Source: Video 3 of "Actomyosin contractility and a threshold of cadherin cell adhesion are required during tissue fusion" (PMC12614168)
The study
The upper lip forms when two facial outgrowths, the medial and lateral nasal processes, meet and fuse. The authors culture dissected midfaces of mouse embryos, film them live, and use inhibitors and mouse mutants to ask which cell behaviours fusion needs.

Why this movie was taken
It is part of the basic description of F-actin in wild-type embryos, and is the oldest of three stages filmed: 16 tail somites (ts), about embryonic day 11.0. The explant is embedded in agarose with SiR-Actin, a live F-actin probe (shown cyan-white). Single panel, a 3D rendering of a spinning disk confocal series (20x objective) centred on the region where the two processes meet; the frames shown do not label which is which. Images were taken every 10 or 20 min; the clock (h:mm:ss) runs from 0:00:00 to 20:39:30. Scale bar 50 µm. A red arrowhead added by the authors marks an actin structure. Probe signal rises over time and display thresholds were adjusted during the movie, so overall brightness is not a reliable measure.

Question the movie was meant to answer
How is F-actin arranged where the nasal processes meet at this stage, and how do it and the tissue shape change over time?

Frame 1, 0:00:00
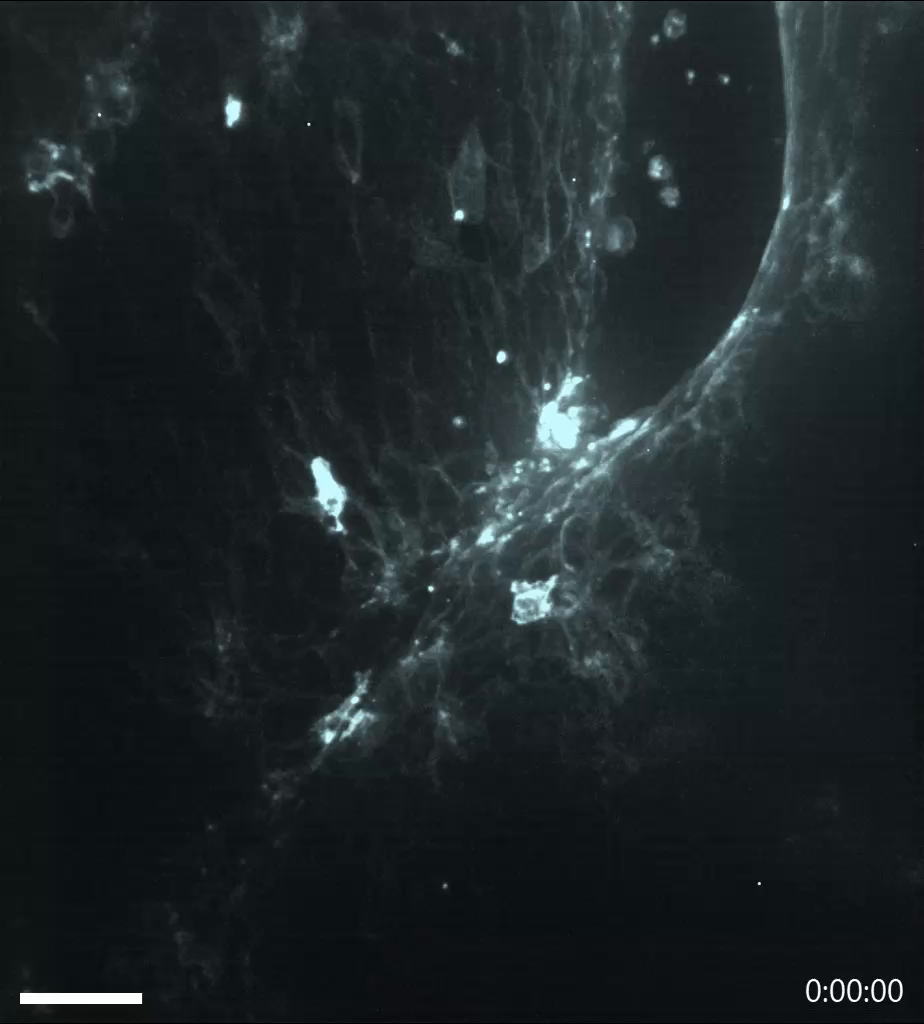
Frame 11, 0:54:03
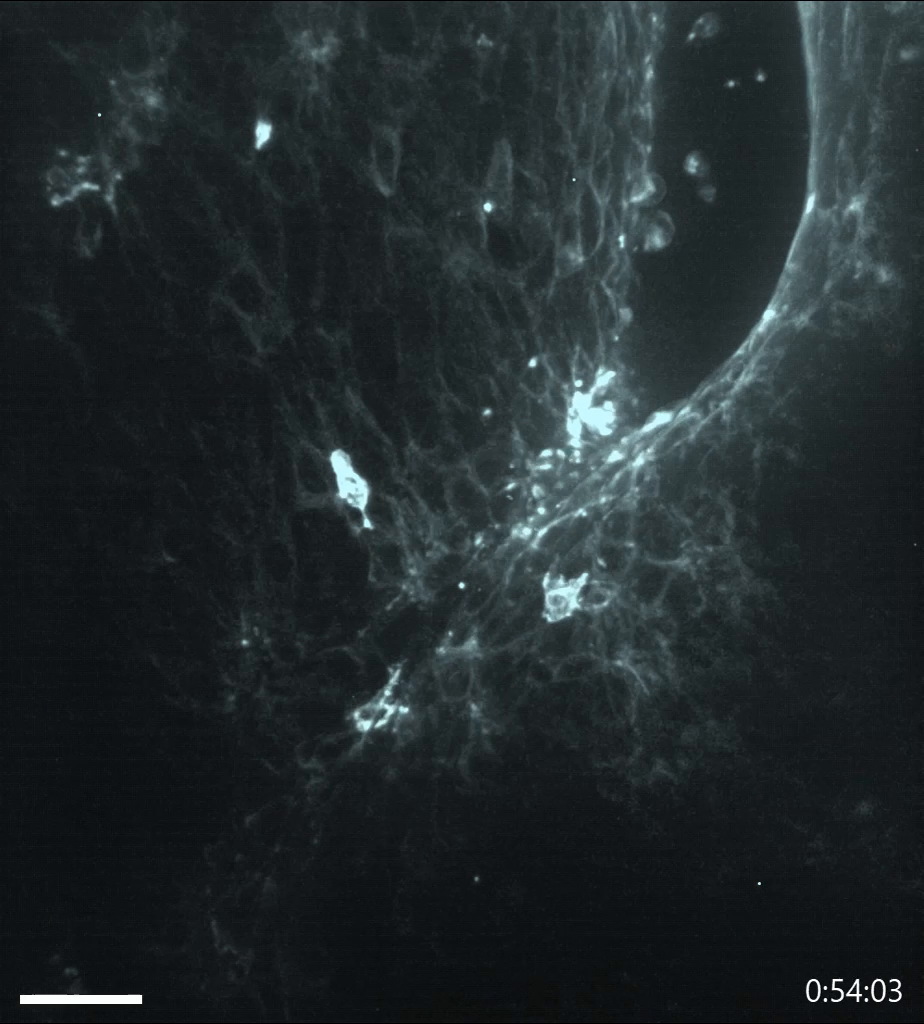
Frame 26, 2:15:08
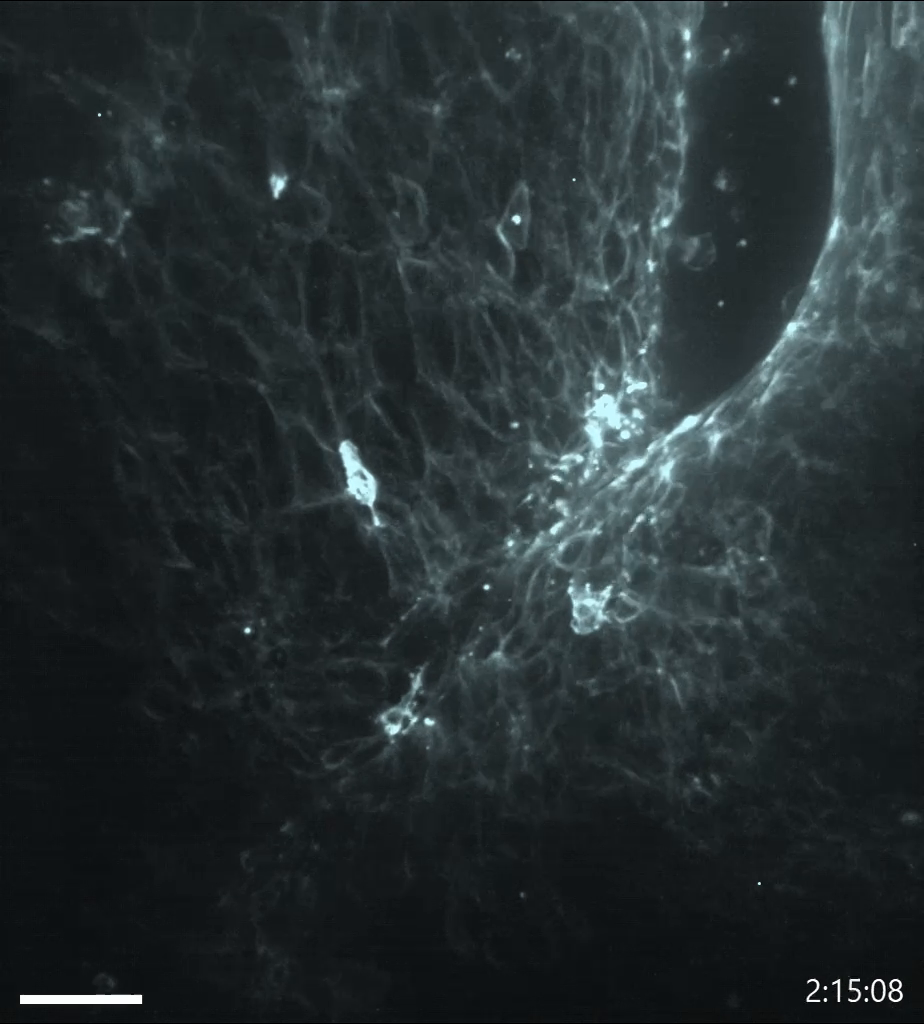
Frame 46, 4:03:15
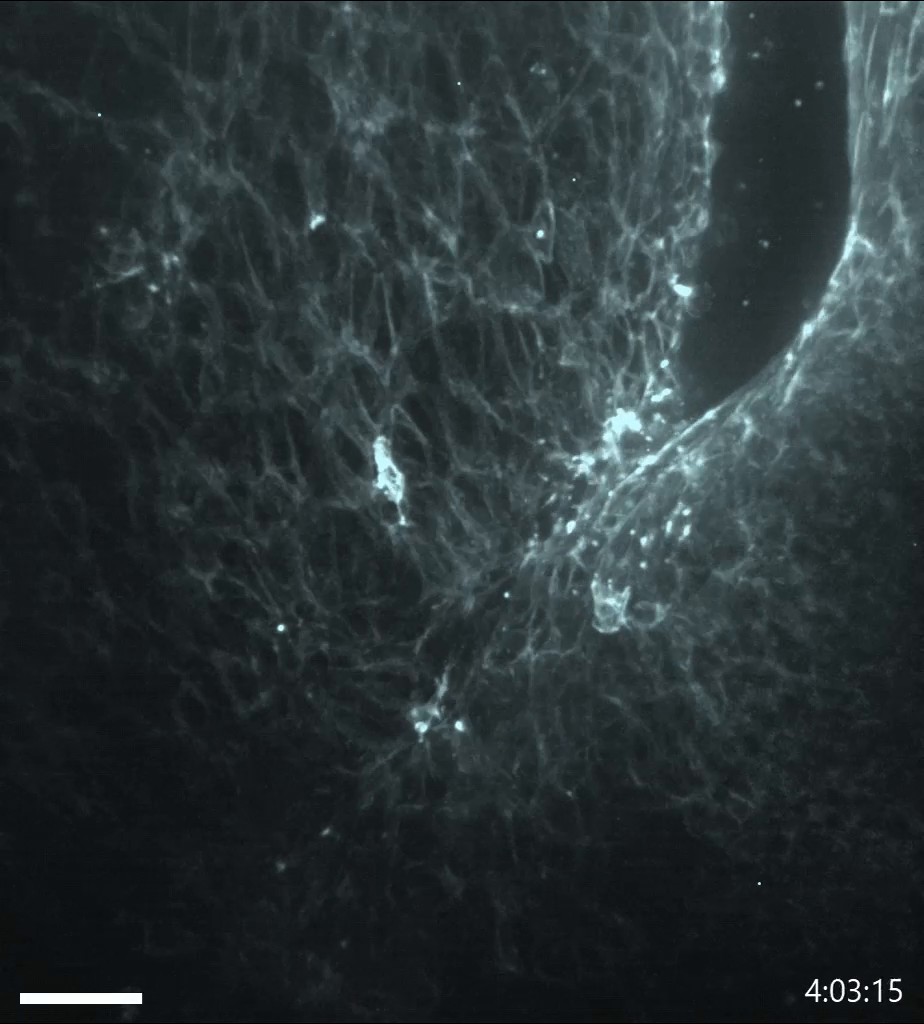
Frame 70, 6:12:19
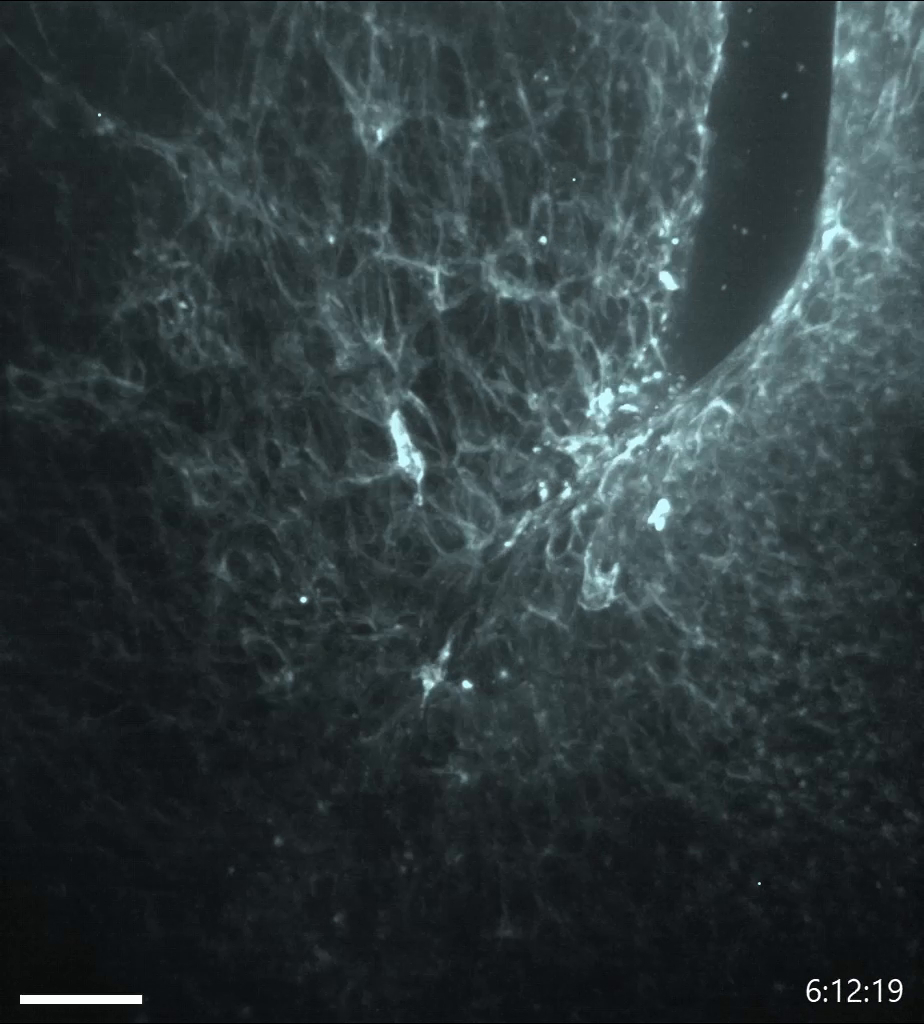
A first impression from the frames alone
The seam keeps its length for about 15 h while tissue converges on it from other directions. Seen: the elongated cell and the lower labelled cell remain very roughly 90-97 µm apart from 0:00 to about 15:20, apart from temporary shifts of a few to 10 µm. Over the same period the vertex comes nearly twice as close to the elongated cell and the upper flank compacts by tens of µm. After 14 h the rounded lower-flank cell and the body opposite come about 25 µm closer across the seam, again without lengthening along it. The notes treat the early and late phases separately; taken together they suggest one persistent, anisotropic deformation. Established: convergent extension would lengthen one axis as the other narrows. Inference: narrowing without lengthening needs tissue to thicken, fold inward or lose cells, so the seam may act as a stiff or inextensible line. Rotation of the explant about the seam axis would also shorten only the perpendicular axis.

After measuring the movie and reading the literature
Constant "seam length" reflects an oblique cell pair
In one movie of a closing mouse lip, two bright cells stay about 90 µm apart for 15 hours, but the line joining them crosses the seam obliquely and swings towards it, so it does not measure the seam, which in projection shortens mainly in the first 8 hours and then stays nearly constant.

The upper lip closes as the lateral (LNP) and medial (MNP) nasal processes zip together. The first reader saw two bright cells stay about 90 µm apart for 15 h while tissue came closer, and proposed an inextensible seam. The test that would decide, 3D tracking, cannot be run on projections, and everything here rests on one explant.

The distance is real: 94 µm at the start and 90 µm at 15.3 h, range 83-101, checked by tracking back and by dense flow.

The pair is not on the seam. The elongated cell starts 65 µm away on the LNP flank, and the joining line crosses the seam at 44°, swinging to 22°. Its part along the seam grows from 68 to 83 µm while the part across halves; the two cancel. Of 491 similar LNP-side pairs at 30-45°, 52% also keep their length within 10%; none of 784 at 60-120° do. In fairness, 56% of 273 seam pairs at 0-15° also keep it, against 7% of 166 at 165-180°, so this statistic alone does not separate the two readings.

Measured directly, the seam shortens by 8% to the rim cluster and 18% to the cleft apex, and the corridor by 13%. A synthetic control shows the method detects lengthening, constancy and shortening. The deformation has two phases. Until about 8 h the corridor shortens along the seam (0.85) and widens across (1.29). From 8 to 15 h it holds its length (1.02) and narrows to 0.70 (products of a check epochs). The second phase agrees with the reader's weaker claim of narrowing without lengthening; the first contradicts one persistent pattern.

The flanks differ: LNP projected area halves while MNP widens across by 57%. A ridge rolling about its crest would do this. A rigid ridge rolling about 44° fits to 5 µm at 15.3 h, against 19 µm for in-plane motion, but the fit is flexible, leaves residuals, and has no null. Tilt is plausible and untested; real compaction may add to it.

Among three younger movies, the chord is within 10% in two and shortens in one; only DMSO narrows strongly with its length kept; none shows the flank asymmetry.

The authors report zippering that shortens the nasal slit, without strain in the parts read. Convergence with orthogonal displacement is known in the palate, and local junction shortening in the neural tube.

Conclusion: constant E-L distance is a landmark-choice effect and does not show a stiff seam. A late phase of narrowing at constant seam length is seen in projection, with its cause unknown.

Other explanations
(a) Stiff seam (about 10%; weaker late-only form 20%). For: from 8.1 to 15.3 h the corridor held its length (1.02) while narrowing to 0.70; L-V chord 124 to 130 µm; seam pairs at 0-15° median 0.92; v4 chord about constant with across 0.72. Against: in 0-8 h the corridor shortened along itself (0.85) while widening across (1.29); L-apex fell 18%; E-L itself falls to 72 µm by 20.7 h. Stiffness was never measured.
(b) True LNP compaction or cell loss added to tilt (about 40%). For: LNP projected area 0.49, imperfect rigid fit. Against: no depth, no cell counts, MNP widens meanwhile, not seen in 3 of 3 younger movies.
(c) Convergent extension along the seam (about 3%). Against: corridor along 0.87 overall; an imposed 20% extension was detected. One interval (8.1-10.1 h) did extend by 5.6%.
(d) Tracking artefact making E-L constant (about 2%). Against: checks. Other points on E give 111 to 101 or 78 to 77 µm, so the amount depends on the point.

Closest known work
Nearest: PMC4388528 (opened, passages), secondary palate; the multilayered epithelium converges on the midline over 12 h with displacement orthogonal to it and extrusion, so in-plane narrowing without simple lengthening is already described, there with 3D tracking. What is left as new here is only projected strain numbers for one 16ts lip explant.
PMC12614168 (source, passages and figures opened): same movie, zippering and slit shortening, no strain.
PMC7008250 (opened, passages): mouse neural tube; junction shortening and semi-rosette at the zippering point; other tissue, no seam-length result in the passages read.
PMC9188751 (search opening only): palate seam removal by streaming migration.

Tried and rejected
Grid template-matching strain gave no output; replaced by dense flow, which passed a synthetic control. The first multi-movie flow run gave no output; rerun one movie at a time. Drift: distances are relative, so translation cancels. Repeated frames removed. The planar fits cannot separate tilt from strain. Not run: a null for the flexibility of the rigid 3D fit, and separate tracks of the two late rounded bodies.

